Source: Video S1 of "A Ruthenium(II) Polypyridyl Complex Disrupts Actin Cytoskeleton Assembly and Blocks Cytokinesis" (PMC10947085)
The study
The authors add a dinuclear ruthenium compound, "RuRuPhen", to cultured human cancer cells and test how it affects the cytoskeleton, cell shape, movement and division.

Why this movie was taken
It is an untreated control, to be compared with movies of cells given 100 µM RuRuPhen. The cells are A2780-CP70 ("CP70"), a cancer cell line. It is a single-panel time-lapse with a greyscale transmitted-light-like image and a red overlay. The paper does not say what the red channel reports; RuRuPhen can be imaged in cells, but none should be present here. Part of the first frame, a band at the top, has no cell image. The caption gives 0–20 h; 121 frames would mean about 10 min per frame if evenly spaced. No clock or scale bar is printed.

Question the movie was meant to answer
How do untreated CP70 cells look, move and divide over 20 h, as a baseline for treated cells?

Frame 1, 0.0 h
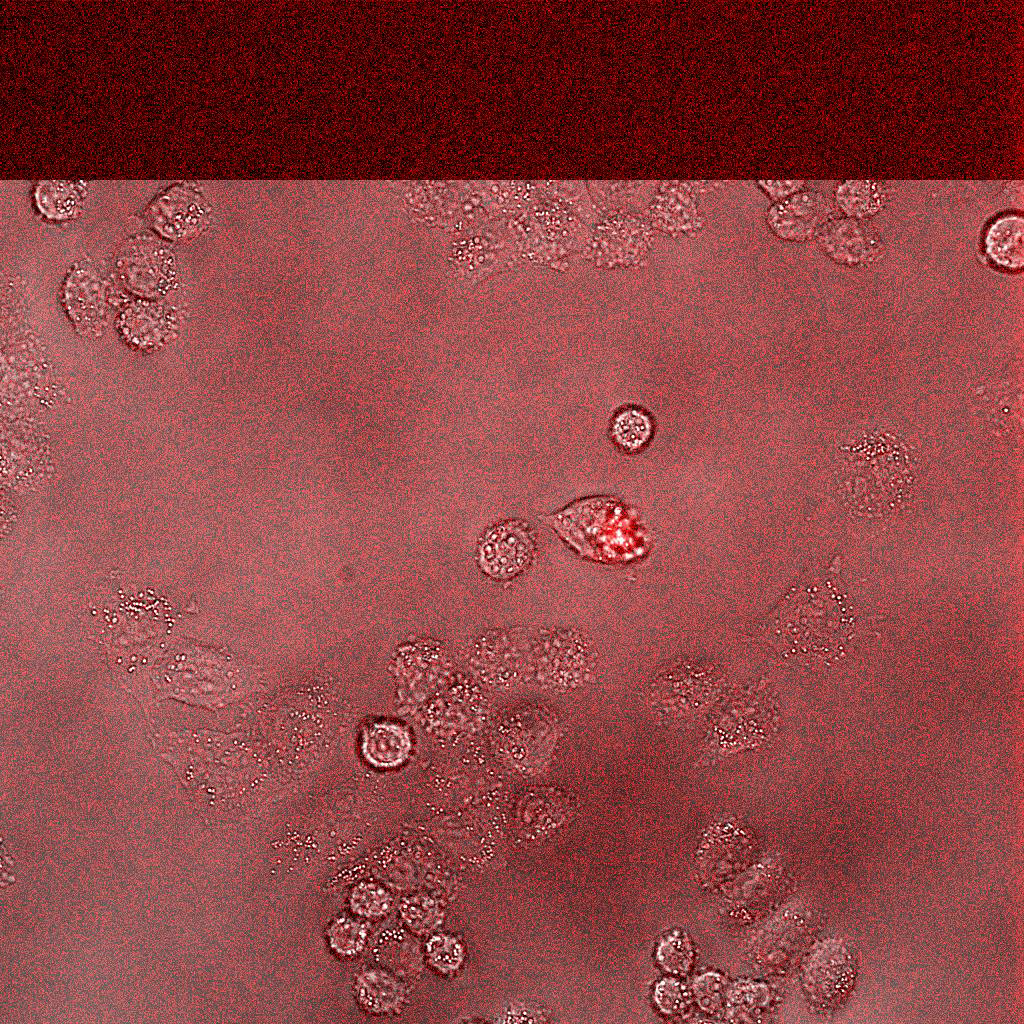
These are A2780-CP70 cells, a cisplatin-resistant human ovarian carcinoma line, growing sparsely enough to have open substrate to crawl into. Adherent cells like these spread by pushing actin-rich edges outward and gripping the surface through adhesions, while actomyosin contraction pulls the rear along. At division they normally retract and round up, microtubules build the spindle, and an actomyosin ring splits the cell in two. This untreated run sets the normal pace of these behaviours, against which a cytoskeletal effect of RuRuPhen can be judged.

At the start, the population is mixed in its attachment. Some cells are well spread, so thin that their edges almost vanish and mainly their refractile granules (probably lipid droplets or endolysosomes) give them away. Others sit compact in small clusters, perhaps descended from recent divisions or still spreading. A few isolated round cells have sharp, dark rims; they could be in mitosis, weakly attached or dying, and one frame cannot decide. One teardrop-shaped cell tapers to a thin process, suggesting polarity, and holds strong punctate fluorescence in its blunt end. With no drug expected, autofluorescent vesicles or material taken up by a damaged cell are possible sources; most other cells show no clear signal above noise.

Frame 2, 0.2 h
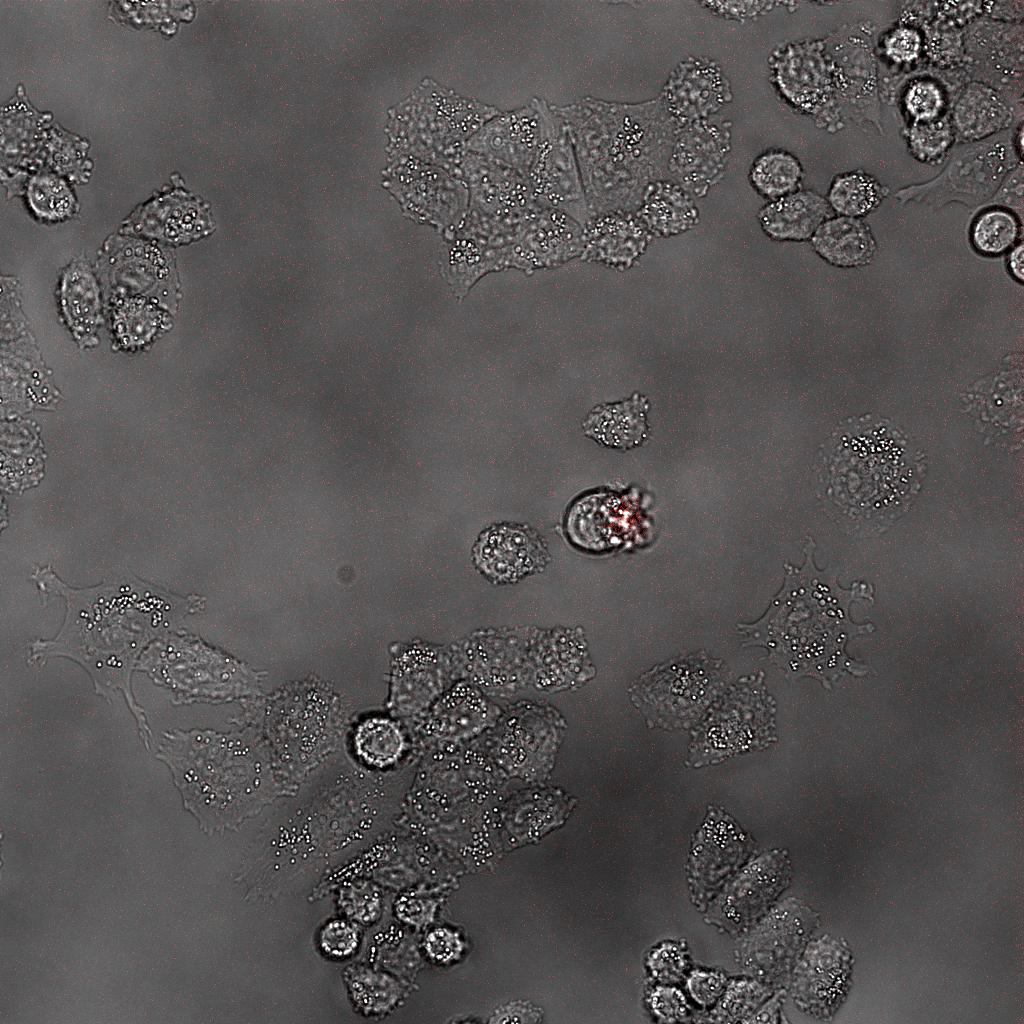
The most telling changes are in two isolated cells moving in opposite directions. The small round cell in the open gap has lost its dark rim and become flatter, angular and knobbly. It is probably gripping the substrate and pushing out actin-driven protrusions. No sister cell lies beside it, so attachment fits better than exit from mitosis.

Its fluorescent neighbour has pulled in most of its tapered end and rounded up, while blebs crowd the end holding the fluorescent vesicles. Cortical contraction forcing membrane off the actin cortex would explain this. A passing contraction, stress or early death would all fit, and blebbing alone cannot separate them; the earlier taper now looks less like stable polarity. The strongly rounded cell beside the central cluster stays round, so its state remains open.

Elsewhere, an epithelial-like island shows close cell-cell borders, and spread cells show branched processes. Sharper focus may have revealed these rather than growth, and the lower background signal probably reflects changed imaging settings.

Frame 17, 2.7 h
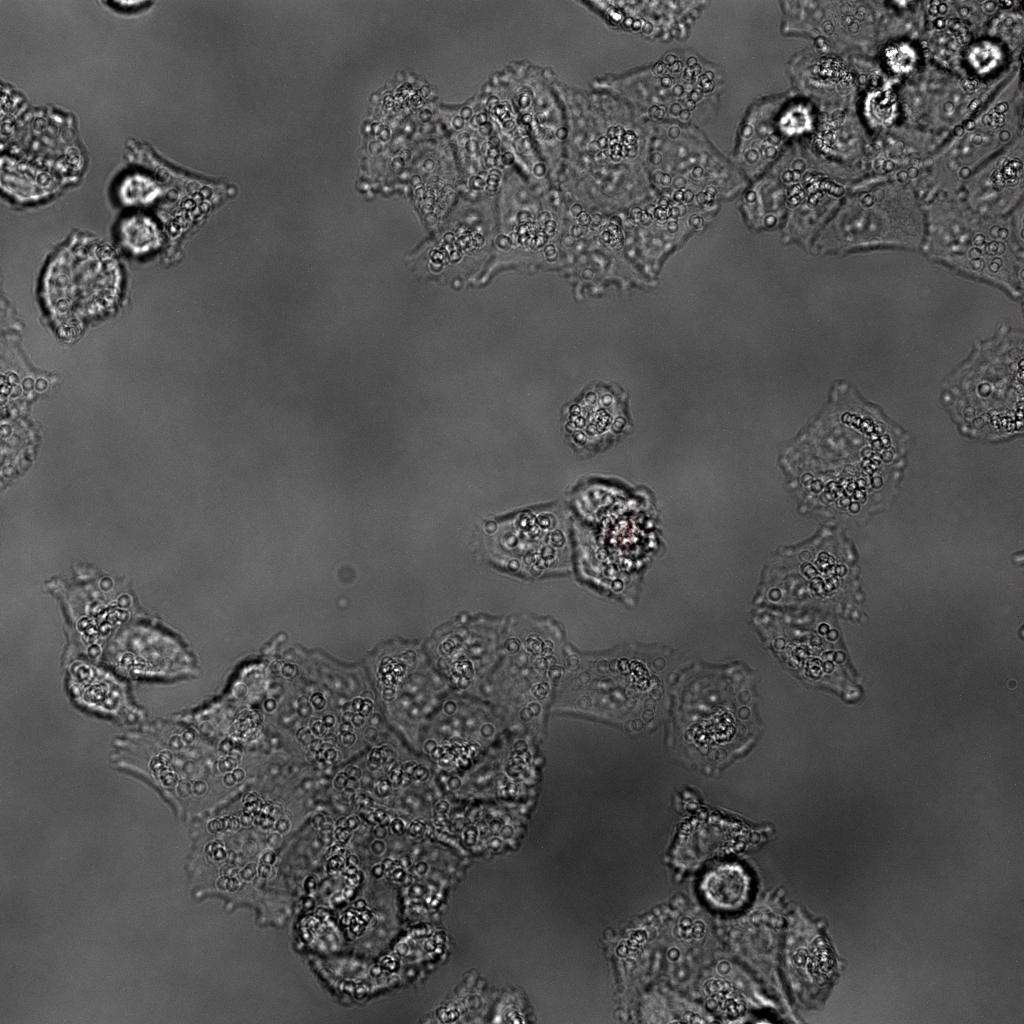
These cells are cycling actively: several have passed through mitosis in under three hours. The star-shaped cell on the right shows the sequence best. It pulls in its processes by 0.7 h, is a sphere crossed by a straight band, almost certainly a metaphase plate, at 1.0 h, is two cells by 1.2 h, and its daughters have re-spread by about 2 h. Dismantled adhesions and a stiffened actomyosin cortex probably drive the rounding, making room for the spindle that aligned those chromosomes. The left-hand branched cell follows about 40 minutes later, and a cell at the upper left has just divided. The round cell beside the central cluster was indeed mitotic, having split by 0.5 h.

The fluorescent cell was not dying: it re-spread, rounded again and apparently divided by 1.5 h. The blebby, labelled lump is probably debris stuck to it or engulfed.

Most small round cells below the central cluster have flattened into the island, whereas several bright round ones at the upper right persist. At least one of these is the daughter of a division at 0.7 h whose sister flattened within about half an hour, so sisters can differ sharply in re-spreading. The granules' ring-like look is probably defocus, not swelling.

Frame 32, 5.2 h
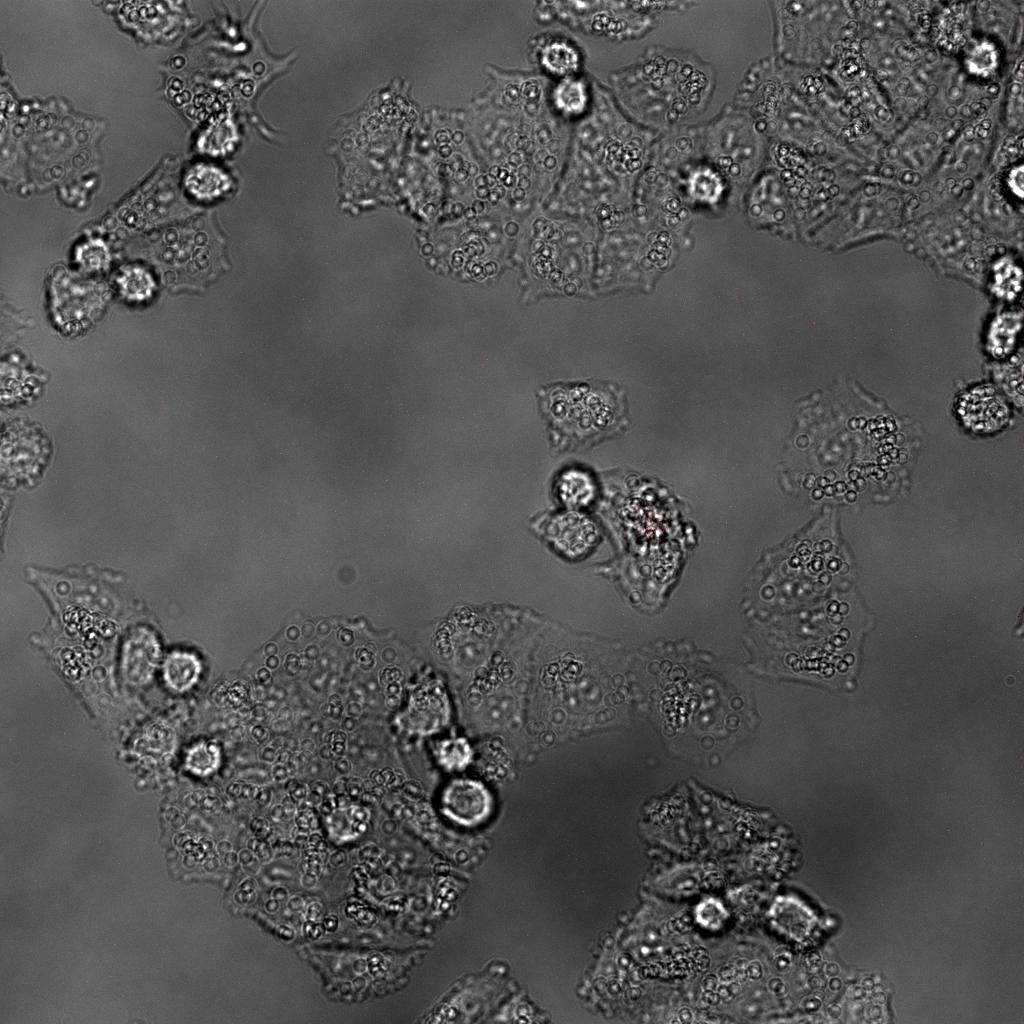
A burst of mitoses runs through the culture, inside packed sheets as well as at free edges. A cell in the central island is flat at 3.5 h, round at 4.0 and 4.3 h, and two daughters by 4.5 h; by 5.2 h one daughter is flattening while another large cell has rounded beside it. The left-hand, upper-left and top-island cells divide on similar schedules, as does the fluorescent cell's neighbour. In the lower-right cluster several cells divide between 2.8 and 3.5 h, one passing from a clear metaphase plate at 3.2 h to cleavage at 3.3 h. Rounding to cleavage thus takes roughly an hour or less, implying that spindle assembly and actomyosin cytokinesis proceed without obvious delay. The clustering in time may reflect shared ancestry or partial synchrony.

Most of these lower-right daughters re-spread into their cluster within about an hour, probably by rebuilding adhesions, but one stays bright and round. The left-hand group now joins the central island. The fluorescent lump stays against the labelled cell's two daughters, still fitting stuck or engulfed debris. The bright daughter at the upper right has stayed round throughout, too long for these mitoses, so poor attachment or death is likelier.

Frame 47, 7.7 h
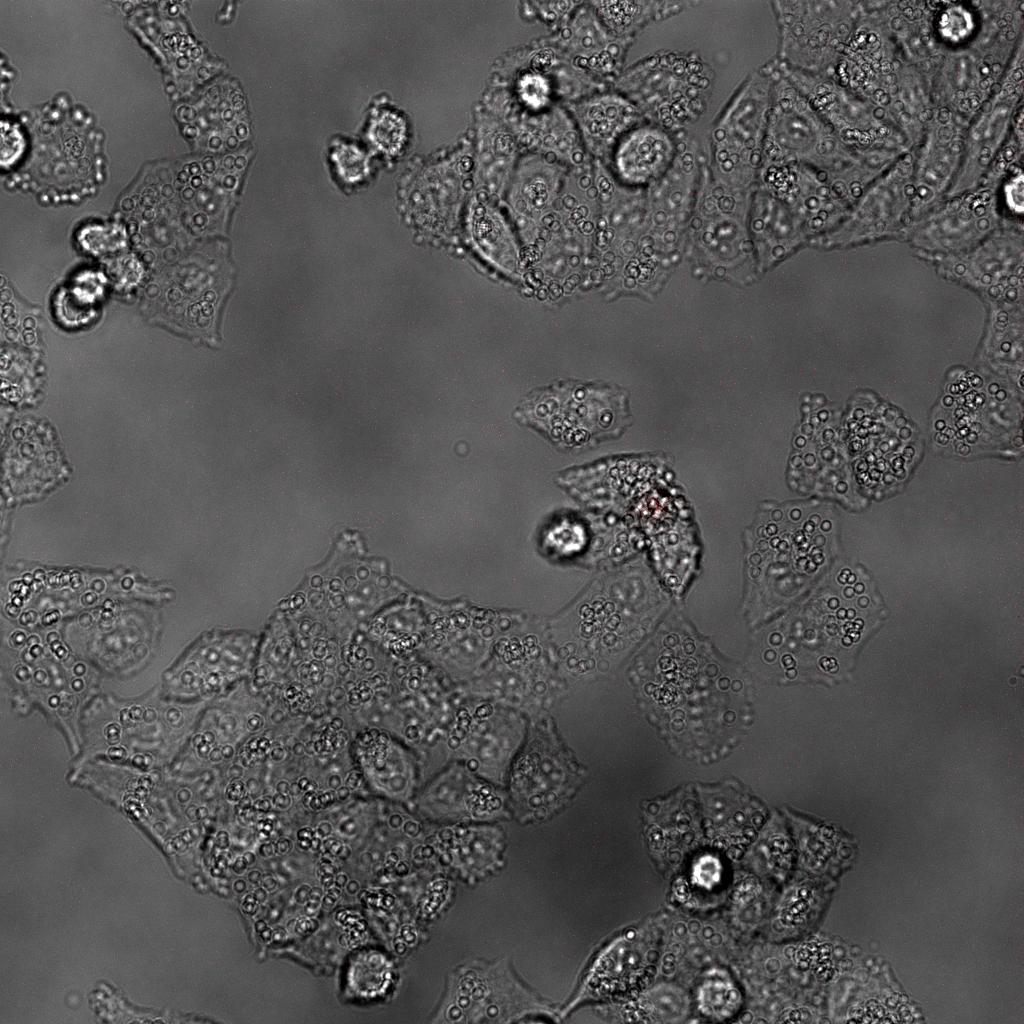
Division now runs straight into re-spreading, so the culture keeps expanding its sheets. The thin, isolated cell on the right retracts by 6.0 h, is a smooth sphere at 6.3 h and two daughters at 6.8 h; by 7.7 h both are flat, side by side. Along the central island's right margin, the row of rounded cells seen at 5.7 h flattens within about an hour into polygonal members of the sheet, probably through Rac/Arp2/3-driven spreading and renewed junctions. Daughters don't always rejoin: a pair from the top island's left end sits detached and knobbly as that island's edge draws back.

Between divisions, the lower cell of the fluorescent group sends a pointed process down to two thin, spreading central cells and touches them, linking the groups.

Three bright, compact cells, including one beside the fluorescent cell, stay round throughout, over two hours. Each is one daughter of a division seen between 3.3 and 4.8 h whose sister has flattened, so the difference arises after an apparently complete cleavage. That outlasts the mitoses here, so failed or delayed re-spreading, or death of one daughter, is likelier than a held-up mitosis.

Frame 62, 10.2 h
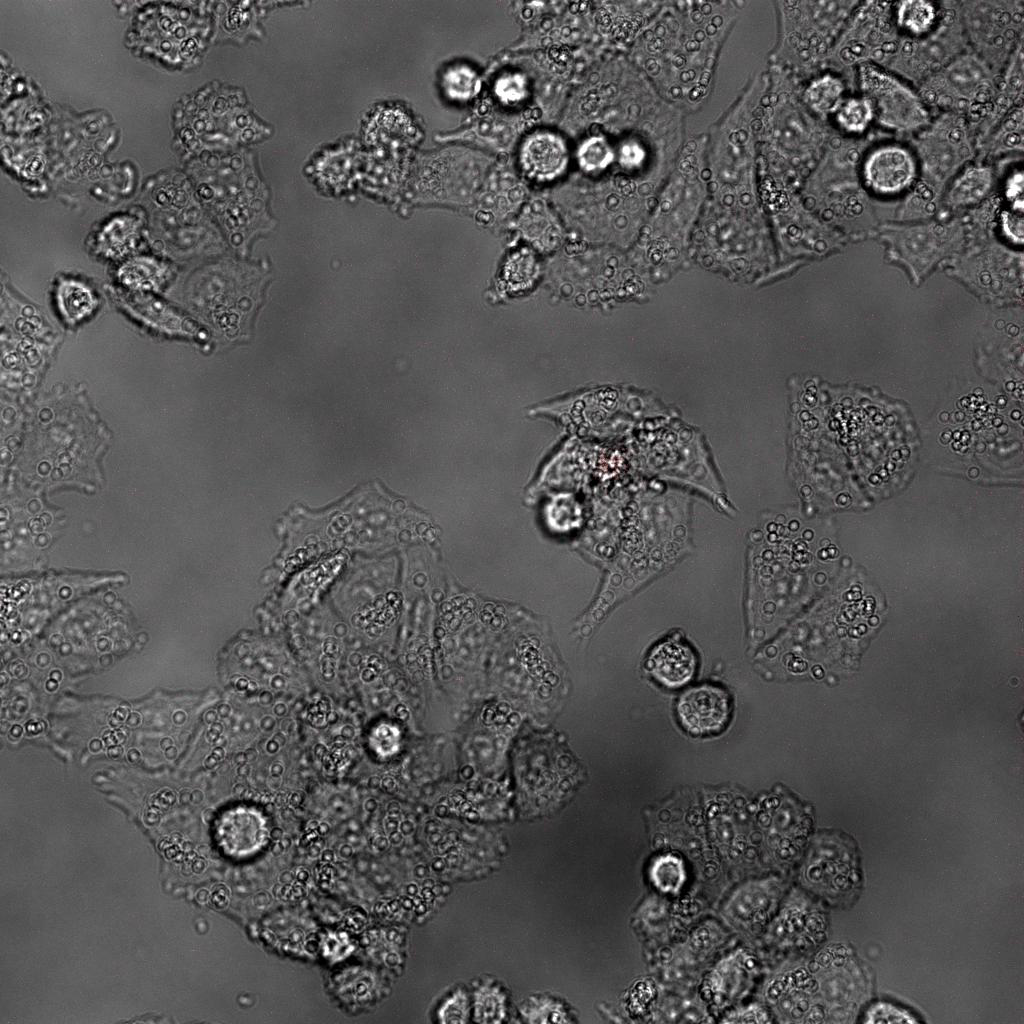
Mitosis is now reshaping cell contacts as well as adding cells. The right-hand cell of the bridge to the fluorescent group lets go by about 8.7 h, rounds by 9.7 h and is two equal daughters by 10.2 h, fitting loss of adhesions on mitotic entry. Its partner leaves the central island with a trailing tail and stays with the fluorescent group, which the isolated cell above has also joined. The bridge was temporary, and the detached pair by the top island has now rejoined it.

Crowded divisions can look three-way without being so. At the central island's lower tip, one sphere becomes two daughters at 8.3 h, and the flat cell against them rounds by 8.5 h and then divides itself. In the top island, cells beside already compact daughters round and split in the same way, so neighbours in succession explain these trios better than multipolar spindles.

Recovery is uneven between sisters. A mid-island division at 8.3 h leaves one flattening daughter and one compact, bright body still round at 10.2 h, and the bright cell beside the fluorescent group also stays round. Arrest, death or slow re-spreading would fit, so an untreated baseline includes prolonged roundness.

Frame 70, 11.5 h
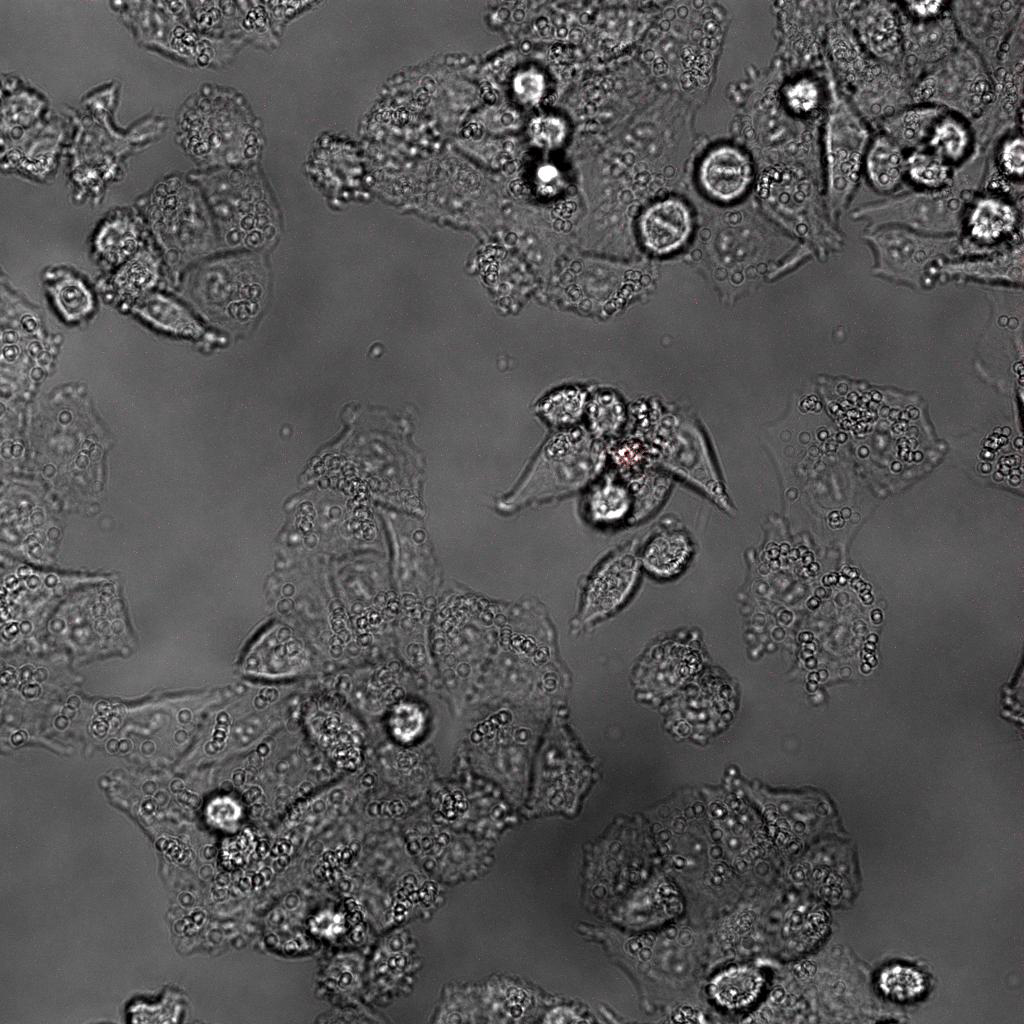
Chromosomes are being aligned in neighbouring cells at the same moment. Two cells in the top sheet are elongated and flat at 11.0 h, lens-shaped at 11.3 h and round by 11.5 h, each crossed by a straight band that is almost certainly a metaphase plate. The spindle itself remains unresolved, but its product shows that microtubules are capturing and aligning chromosomes normally. Their near-simultaneous entry suggests they are sisters.

The fluorescent group divides twice. Its upper cell rounds by 10.7 h and is two by 11.0 h; the tailed cell is round at 11.0 h and two by 11.3 h. One daughter already tapers along the old tail's direction at 11.5 h, perhaps guided by retained retraction fibres. The label stays where the cells meet, still fitting stuck or engulfed debris.

Recovery is less uniform: the former bridge cell's daughters flatten together, whereas the central island's newest pair flattens unequally. The compact daughter in the lower-right group, round since about 3.5 h, flattens between 10.5 and 10.7 h, so even seven hours of roundness can end in re-spreading. The bright mid-island body and the fluorescent group's bright neighbour remain round, their fate open.

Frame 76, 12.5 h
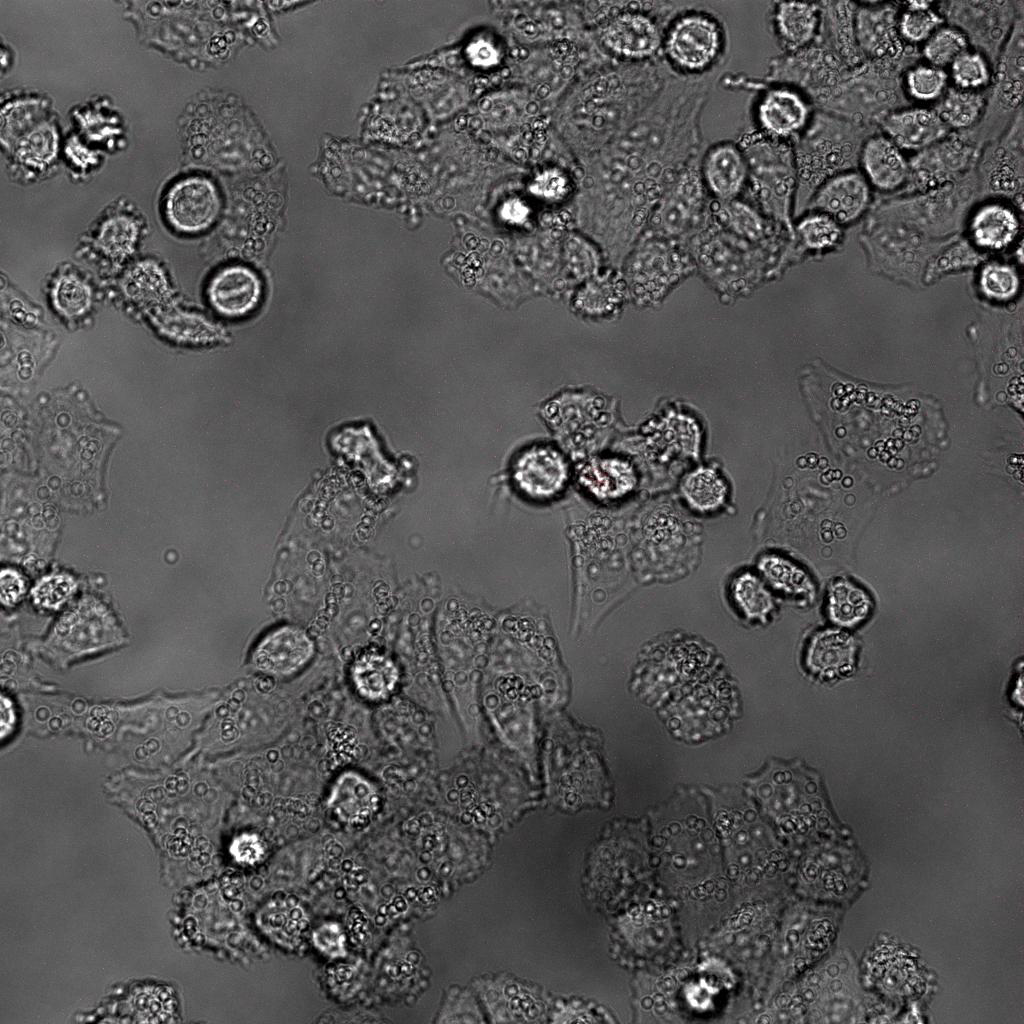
The culture is in another dense wave of mitosis, and its timing shows how briskly untreated spindles work. Both cells with metaphase plates complete division, one by 11.7 h and its neighbour by 11.8 h. Plate to two daughters thus takes 20 minutes or less, implying rapid satisfaction of the spindle checkpoint, anaphase and cleavage. Two flat neighbours right of centre are both spheres at 12.2 h and four daughters by 12.5 h; they are apparently the star-shaped cell's two daughters, born at 1.2 h, so sisters have kept step through a cycle of about 11 hours.

In the fluorescent group, the right-hand tapered cell rounds by 12.2 h and splits by 12.5 h, as the left-hand one rounds, leaving fine lines that are probably retraction fibres. The label now overlies the persistently round body, which may be its carrier rather than a dividing cell. The bright mid-island body, round since its birth at 8.3 h, flattens by 11.7 h, another late recovery rather than a death.

The branched cell at the upper left rounds by 12.0 h, then becomes a lobed, blebbing mass. Death or unusually blebby cytokinesis could explain this.

